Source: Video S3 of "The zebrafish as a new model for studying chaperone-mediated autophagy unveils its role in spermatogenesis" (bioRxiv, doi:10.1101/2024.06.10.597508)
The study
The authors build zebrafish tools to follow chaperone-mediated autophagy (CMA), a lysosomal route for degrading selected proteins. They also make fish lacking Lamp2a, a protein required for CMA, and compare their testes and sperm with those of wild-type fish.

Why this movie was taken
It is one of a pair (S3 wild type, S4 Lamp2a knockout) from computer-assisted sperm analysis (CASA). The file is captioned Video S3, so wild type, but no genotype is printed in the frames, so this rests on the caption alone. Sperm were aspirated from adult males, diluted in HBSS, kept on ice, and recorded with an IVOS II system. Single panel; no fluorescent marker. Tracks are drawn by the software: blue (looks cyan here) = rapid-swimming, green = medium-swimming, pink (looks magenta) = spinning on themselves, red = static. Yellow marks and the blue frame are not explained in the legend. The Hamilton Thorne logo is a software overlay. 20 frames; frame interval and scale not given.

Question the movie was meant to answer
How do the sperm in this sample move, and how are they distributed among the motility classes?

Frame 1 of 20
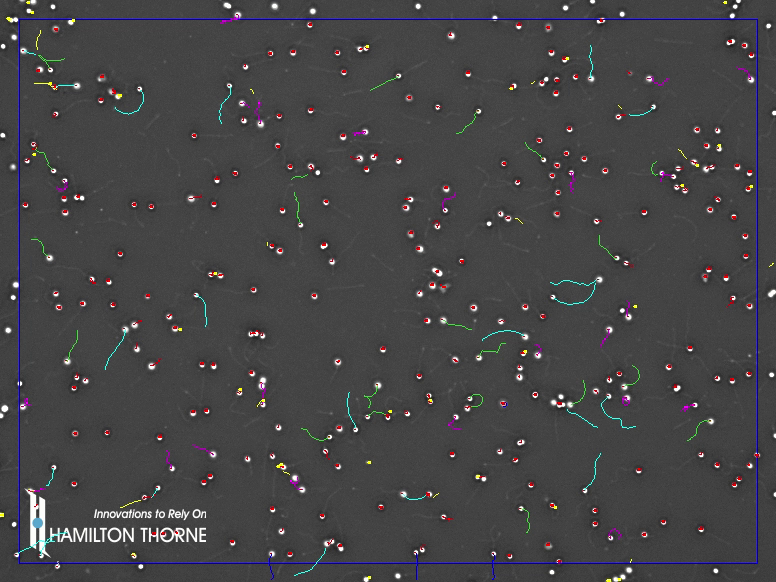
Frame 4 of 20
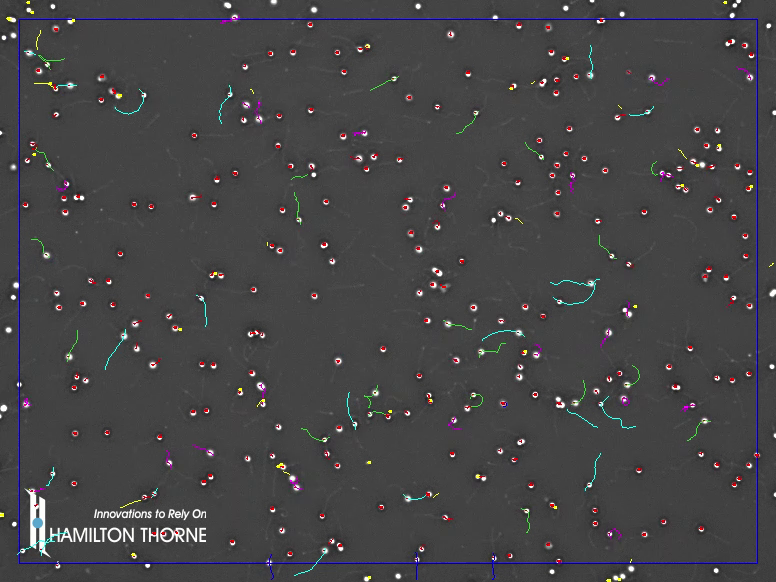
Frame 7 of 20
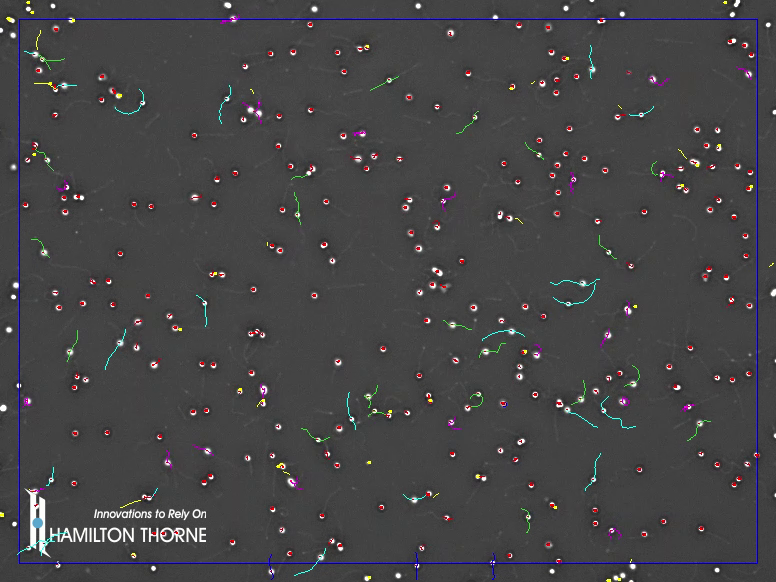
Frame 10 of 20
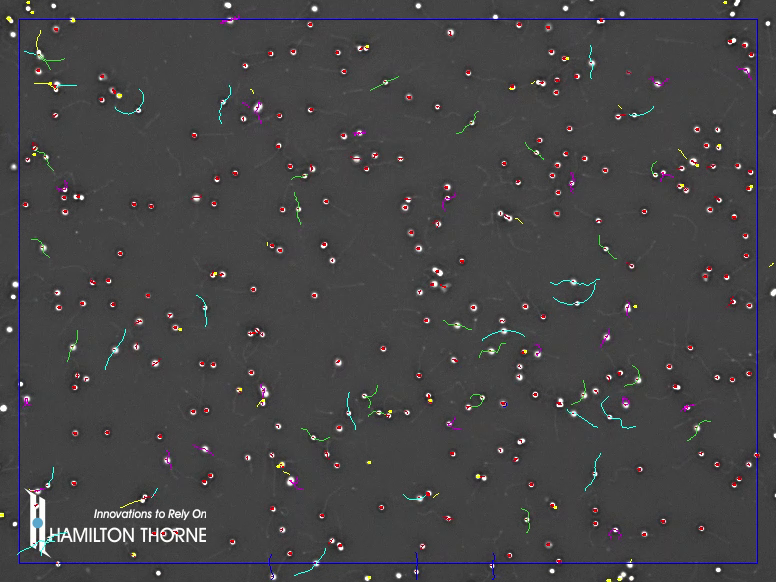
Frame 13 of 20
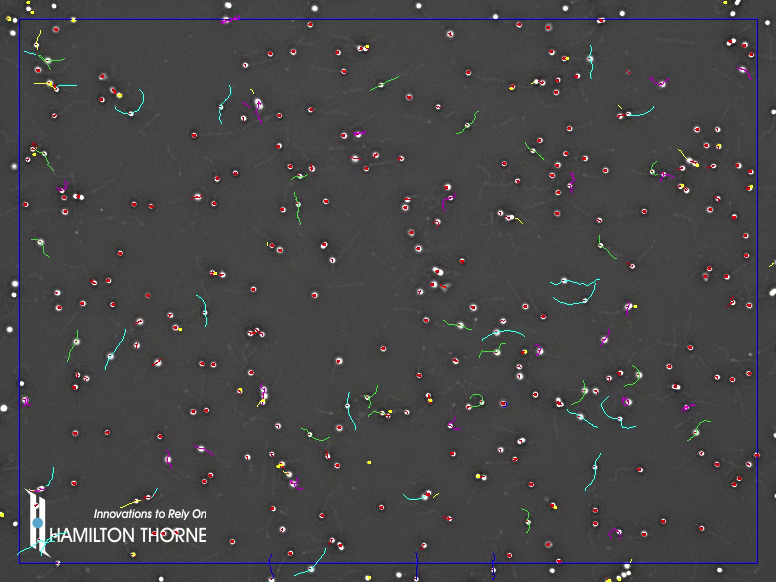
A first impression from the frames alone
The spinning class looks largely like slow forward swimmers, with few true spinners. Seen: the isolated spinner advances in nearly one direction for the whole clip, leaving an open, almost straight path. Several other spinning tracks are also open arcs, whereas one cell near the kinked rapid track completes a ring. Inference: this class may be a low-speed category that pools weak beating, asymmetric beating, tethering and broken tracks. If so, a genotype effect described as more or less spinning could really be a shift in swimming speed.

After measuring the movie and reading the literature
Sperm labelled "spinning" are sorted by slow speed
In this wild-type zebrafish sperm recording, pink tracks labelled as sperm spinning on themselves differ from the other colours in average speed, not in turning, and only 5 of 17 cleanly tracked pink cells turn through half a circle or more.

First, what could not be run: the instrument settings and raw tracks are not available, so the rule behind the colours is inferred from the movie.

A sperm that beats symmetrically goes forward; one that beats asymmetrically circles; one that is stuck or beats weakly rocks in place. A speed class mixes all three. The legend to Video S3 says pink tracks are sperm spinning on themselves. I re-tracked the heads to see.

The reader's example is exact. The isolated pink cell moves forward at each of 19 steps and turns 2 degrees in all. A neighbour closes a ring, 323 degrees. Of 17 clean pink tracks in S3, five turn by half a circle or more, seven are clearly forward, and the others wander or arc. In S4, one of eight turns and seven are forward.

Colour follows speed. Average path velocity cutoffs fitted on S3 give the right colour for 41 of 45 motile tracks there and 12 of 13 in S4, which was not used for fitting. Turning sorts pink from green at chance (22 of 45) and adds nothing to speed. A green cell loops and stays green. This holds for two recordings, one per genotype, and says nothing about why a cell is slow.

Some results go against the reading. Turners are commoner in pink (5/17 against 1/28 green and cyan, p=0.023), so the legend has some basis. "Largely forward" fails the strict count in S3 (7/17), and the share differs in S4 (p=0.042). Straight-line velocity sorts pink from green as well as path velocity does, but does worse over all classes. A few red "static" cells also turn in place.

The paper half contains the answer. Methods list fast, medium and slow by path velocity and no spinning class, so pink is most probably "slow". Fig. 4D1 is a crop of this movie that holds a ring and a rocker but no straight pink track. The paper neither plots nor claims a genotype effect on spinning, so the reader's warning does not apply to a published claim. The share of pink among motile cells does not differ between the two movies (p=0.20).

One point for the authors: the two upper cutoffs differ by 1.35-fold (1.26-1.45), where the printed 50 and 100 give 2.0. Settings may differ from Methods, or the software may smooth differently.

Colouring by speed is ordinary in fish CASA (PMC13440221). This is a label correction, not new sperm biology.

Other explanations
1. Pink is defined by rotation or curvature (about 3%). For: rings are pink, turners enriched (p=0.023-0.035). Against: 10/17 S3 and 7/8 S4 clean pink cells turn <90 degrees; a green cell turns 190 degrees; turn sorts pink/green at 22/45.
2. Pink is set by VSL or a mixed VAP/VSL rule (about 4%). For: VSL ties VAP on pink/green. Against: over all classes VSL is worse (37/45 and 11/13), and its errors include most rings: pink rings and the green loop fall below the red cutoff.
3. "Spinning" means rolling about the long axis. This can be true together with a speed class. Round, unmarked heads do not show roll; not testable. The four rockers are candidates.
4. Broken or swapped tracks make the straight pink paths. Rejected as main cause: the clean set spans 18-20 frames per track with one visible head in the examples viewed; going from n=22 to n=17 removes five forward but no turning tracks, so some straight pink tracks are short fragments.
5. Drift. Rejected: red cells in the same field have median VSL 0.14 px/frame, the isolated pink cell 1.00.

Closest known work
Nearest, opened: PMC13440221 (passages), CASA in two other fish, tracks coloured fast, medium, slow by velocity, circular paths described separately, many among fast cells. Same: colour is speed, shape is separate. Differs: labels correct, other species, no re-tracking.
PMC8900729 (opened): IVOS II bull sperm; motility settings are static and slow VAP/VSL cutoffs plus a progressive VAP and STR rule; none listed is a rotation rule. Three classes, not the four here.
PMC10452253 (opened): "Slow" set by VCL <50 um/s alone. Bull, other software.
PMC12794671 (opened): tight circles and low motility both distort CASA beat frequency. Human.
PMC4354980 (abstract only): non-rolling mouse sperm circle.
Left as new: only the check that this paper's "spinning" colour follows speed, and the cutoff mismatch. Searches found no paper noting either.

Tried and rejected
Drift, repeated frames, broken tracks and noise-made turning as causes. Three inclusion rules: S3 forward 7/16, 7/17, 12/22; turners 5 each time. Turn and straightness as the class rule: 22/45 and 27/45. In the looser set a second green track turns 297 degrees (656,170), but it crosses a pink track and may be a swap. Red class: three "static" cells with VAP >=0.48 also turn >=180 degrees (436,224 in S3; 415,284 and 296,400 in S4), so in-place turning also occurs outside pink; tracker error near neighbouring heads is not excluded. False colour matches at border and logo dropped by the distance filter. Smoothing windows of 1-9 frames: cutoff ratio stays 1.24-1.33, never 2.

